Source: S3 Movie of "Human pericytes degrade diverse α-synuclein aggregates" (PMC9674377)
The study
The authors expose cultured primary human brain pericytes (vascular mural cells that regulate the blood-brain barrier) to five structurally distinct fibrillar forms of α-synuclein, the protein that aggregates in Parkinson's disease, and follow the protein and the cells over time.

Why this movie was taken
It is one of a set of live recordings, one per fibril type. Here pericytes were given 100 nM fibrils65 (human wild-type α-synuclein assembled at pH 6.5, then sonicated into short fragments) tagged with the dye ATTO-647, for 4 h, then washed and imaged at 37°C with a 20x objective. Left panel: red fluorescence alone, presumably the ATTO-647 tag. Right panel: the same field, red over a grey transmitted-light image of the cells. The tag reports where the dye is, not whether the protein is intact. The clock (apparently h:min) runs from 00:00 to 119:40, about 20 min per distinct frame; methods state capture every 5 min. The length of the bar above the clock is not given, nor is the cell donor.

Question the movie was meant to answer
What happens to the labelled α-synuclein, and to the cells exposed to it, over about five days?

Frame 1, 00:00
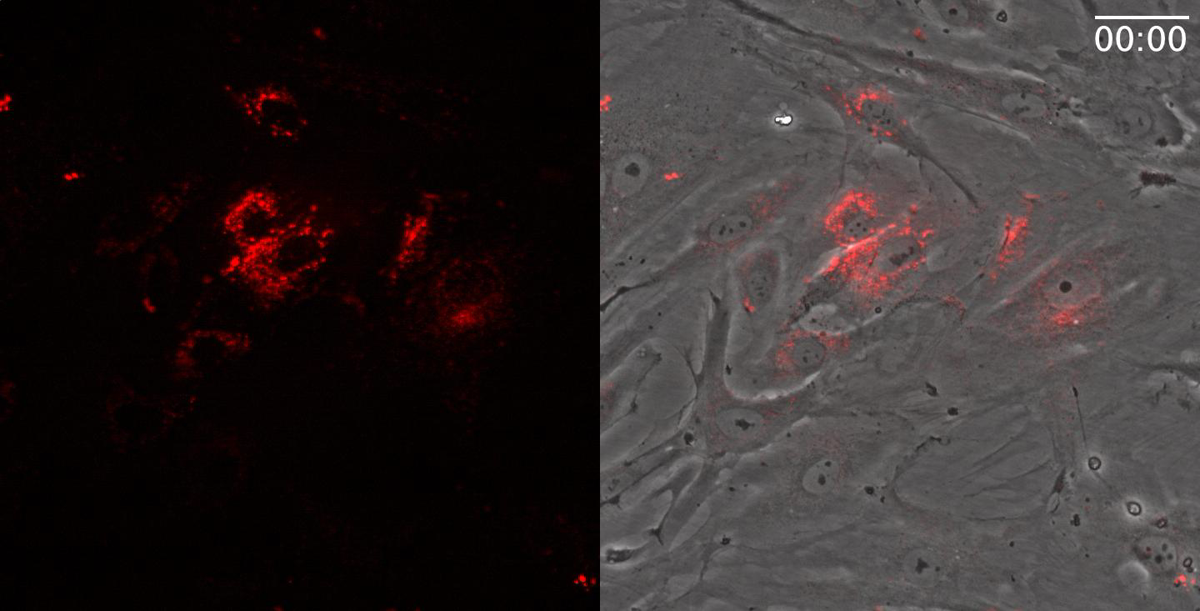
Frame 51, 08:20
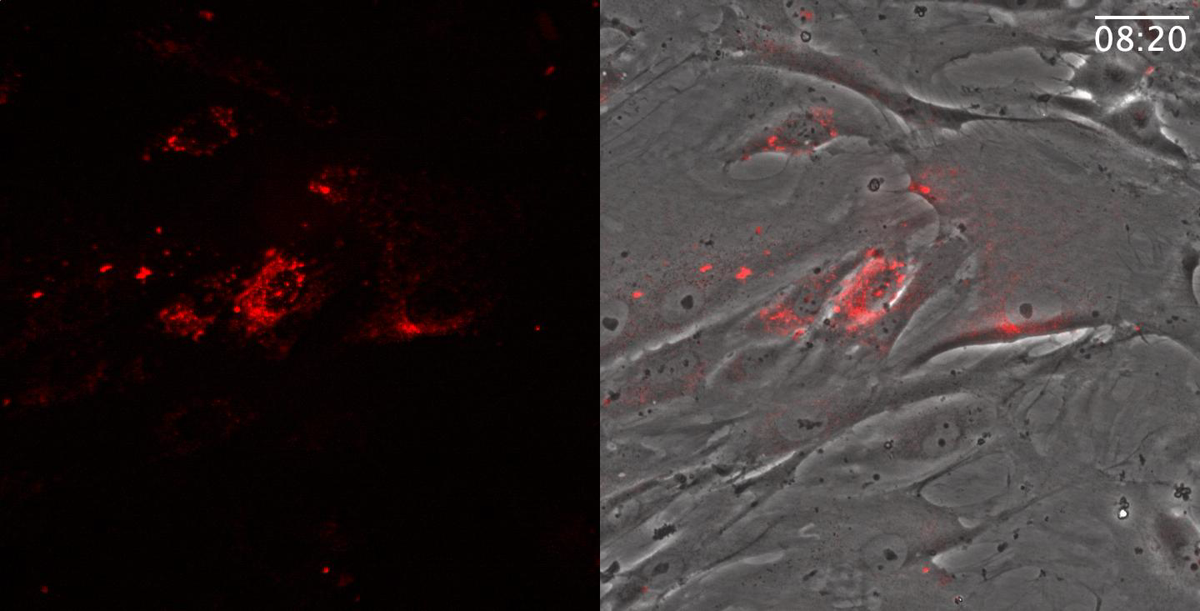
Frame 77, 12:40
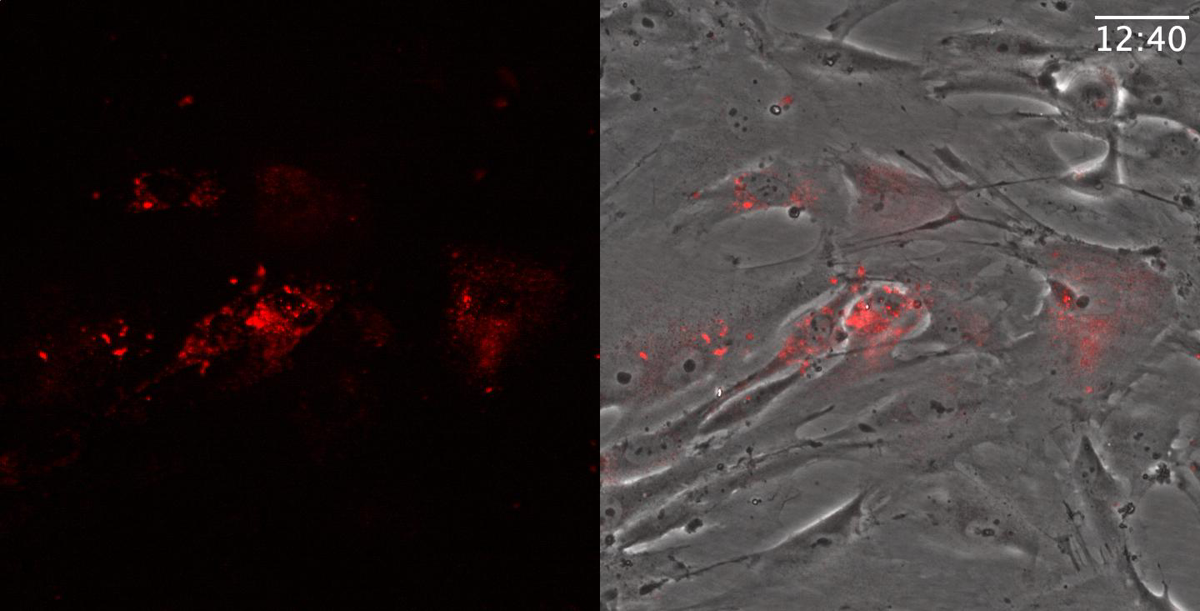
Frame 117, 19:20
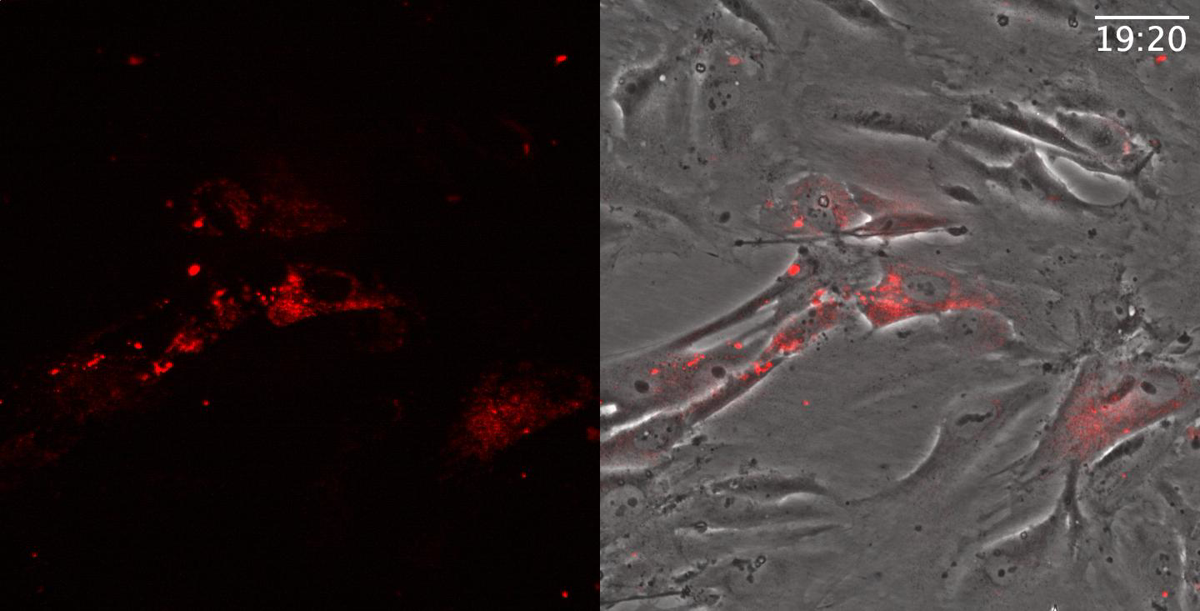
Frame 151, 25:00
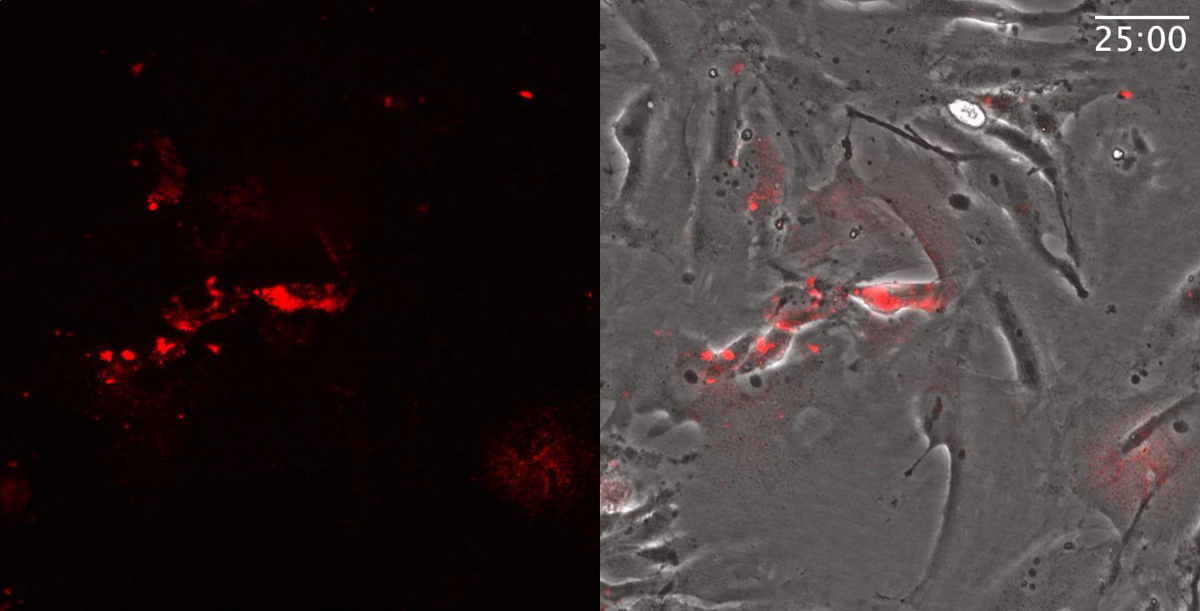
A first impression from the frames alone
Tag loss starts after a long plateau rather than decaying from the start. Seen and reported by the notes' measurements: total signal is roughly steady to about 39:00, then falls by about half by 58:40. Simple first-order lysosomal degradation would give its fastest absolute loss at the start. Inference: clearance may need induction, lysosomal recovery, fibril disassembly to a threshold, or a switch to secretion. The onset falls close to widespread gap formation and repeated contraction, so mechanics could promote release. Saturation in the crowded early stages could hide an earlier fall and create an apparent lag.

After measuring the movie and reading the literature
Named cell dims without a 39-hour wait
The dye summed over the whole view seems to hold and then drop, partly because a bright cell walks out of view; the one cell the claim names dims gradually and has lost nearly half its signal by the supposed start, though one other cell did stay level until about 50 hours.

What could not be tested comes first: there is no raw, unscaled data, no lysosomal or release reporter and no depth information, so the cause of dye loss stays open, and only one cell could be followed as the claim describes.

The claim was that dye in the heaviest-loaded pericyte holds for about 39 h and only then falls. The whole-field sum does look loosely like that: it falls 20-25% in 12 h, rebounds to 34 h, steps down and declines. The step has a plain cause. A large bright cell walks out of the right edge at 34-37 h, taking about 0.2M of 1.2M units. It does not explain everything: without it a dip and rebound remain.

The named cell (1 of 1), followed by its nucleus, has no such plateau. It is nearly flat for 10 h, then about 0.70 at 15-25 h, 0.54 at 35-40 h and 0.33 by 55-58 h. A half-time of 37 h with no lag fits as well as any lag up to 6 h; a 39 h lag triples the error. Clipping is worst at 25-35 h, when the cell rounds up, not early, so saturation does not hide early loss. Fixed specks brighten, giving no sign of bleaching.

Other cells speak against one common gradual decay. The crowded neighbour peaks at 20-25 h and prefers a 25-30 h lag slightly; the upper cell dips and rebounds; the right cell brightens before leaving; the rest of the field shows no net decay over 58 h. An isolated lower cell, visible only from 32 h, holds or rises until about 50 h and then falls. Crowding, shape change and clipping could cause these, but late onset in some cells is not excluded.

In S1 one isolated, unclipped cell falls from 37 to 117 h almost in a straight line, with no late switch; earlier hours could not be tracked. S1's abrupt field drop is again a departing cell. S2, S4 and S5 were measured only as field sums.

The paper reports gradual clearance from fixed cells and blots and I found no live time course. Its fibrils65 counts are roughly flat over one day. Nearest other work shows prompt protein loss in rat pericytes and glia.

Conclusion: the 39 h onset is not supported in the cell it names; the field curve is largely shaped by cells moving and changing shape. Whether pericytes differ in timing is open.

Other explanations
1) True 39 h onset in the named cell: 4%. For: raw field trace. Against: its own track and fits. 2) Late onset in some other cells, at cell-specific times: 25%. For: the isolated lower cell (1 of 2 isolated cells) level from 32 to about 50 h, neighbour N peaking at 20-25 h. Against: the lower cell is unseen before 32 h, moves and spreads, and is partly clipped; N's zone gains material from neighbours; S1's isolated cell declines from 37 h without a hold. 3) Short lag under 10 h in the named cell: 30%. For: flat first 10 h. Against: fit no better than none. 4) Zero-order (saturable) loss, giving a straight line rather than a wait: 20%. For: S1 bottom cell. Against: one cell, display-scaled 8-bit data, drifting gain; in the main lower cell line and exponential fit equally (0.088 each). 5) Saturation hiding an early fall: 5%; in the central cell clipping is low in the first 20 h and peaks at 25-35 h. 6) Contraction-triggered release near 39 h: 3%; no onset there in the named cell. The background does rise (5 to 18), steadily and nearly evenly: free dye, medium or instrument drift, not assignable. 7) Bleaching: 3%.

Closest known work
Nearest: PMC9674377 (source, opened): gradual clearance of five fibril types in human pericytes; same cells and fibrils; no single-cell live kinetics. PMC9569325 (opened, passages): same group; pericytes degrade fibrils and ribbons by lysosomes; population assays, no lag in the passages read. PMC11855147 (opened, passages): rat pericytes drop to 45%, 30%, 13% of start at 1, 3, 6 h, none detected in medium; protein readout, no long lag. PMC12758206 (opened, passages): full-length fibrils about 12 h half-life in neurons, about 6 h or less in microglia and astrocytes. PMC13760137: title and opening only. What is left as new: only a rough dye-loss time for one human pericyte (half-time 37 h), which is a detail, and unproven cell-to-cell differences in timing.

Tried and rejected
Repeated frames: none among kept frames. Bleaching: specks brighten. Early saturation: not seen in the central cell. Global background alone: rejected because it drifts. My first claim that all cells decline gradually: withdrawn after a check. Right cell as sole cause: rejected, since a dip and rebound at 12-34 h remain without it; unlagged and 30 h-lag fits to the full field sum are close (0.804 and 0.771). S1 bottom-cell track before 37 h: discarded, the circle slipped at about 32 h. A check failed on a coding error; a check returned nothing and was replaced by a check. Could not be run: raw unscaled data, lysosomal reporters, inhibitors, medium sampling, z-stacks.

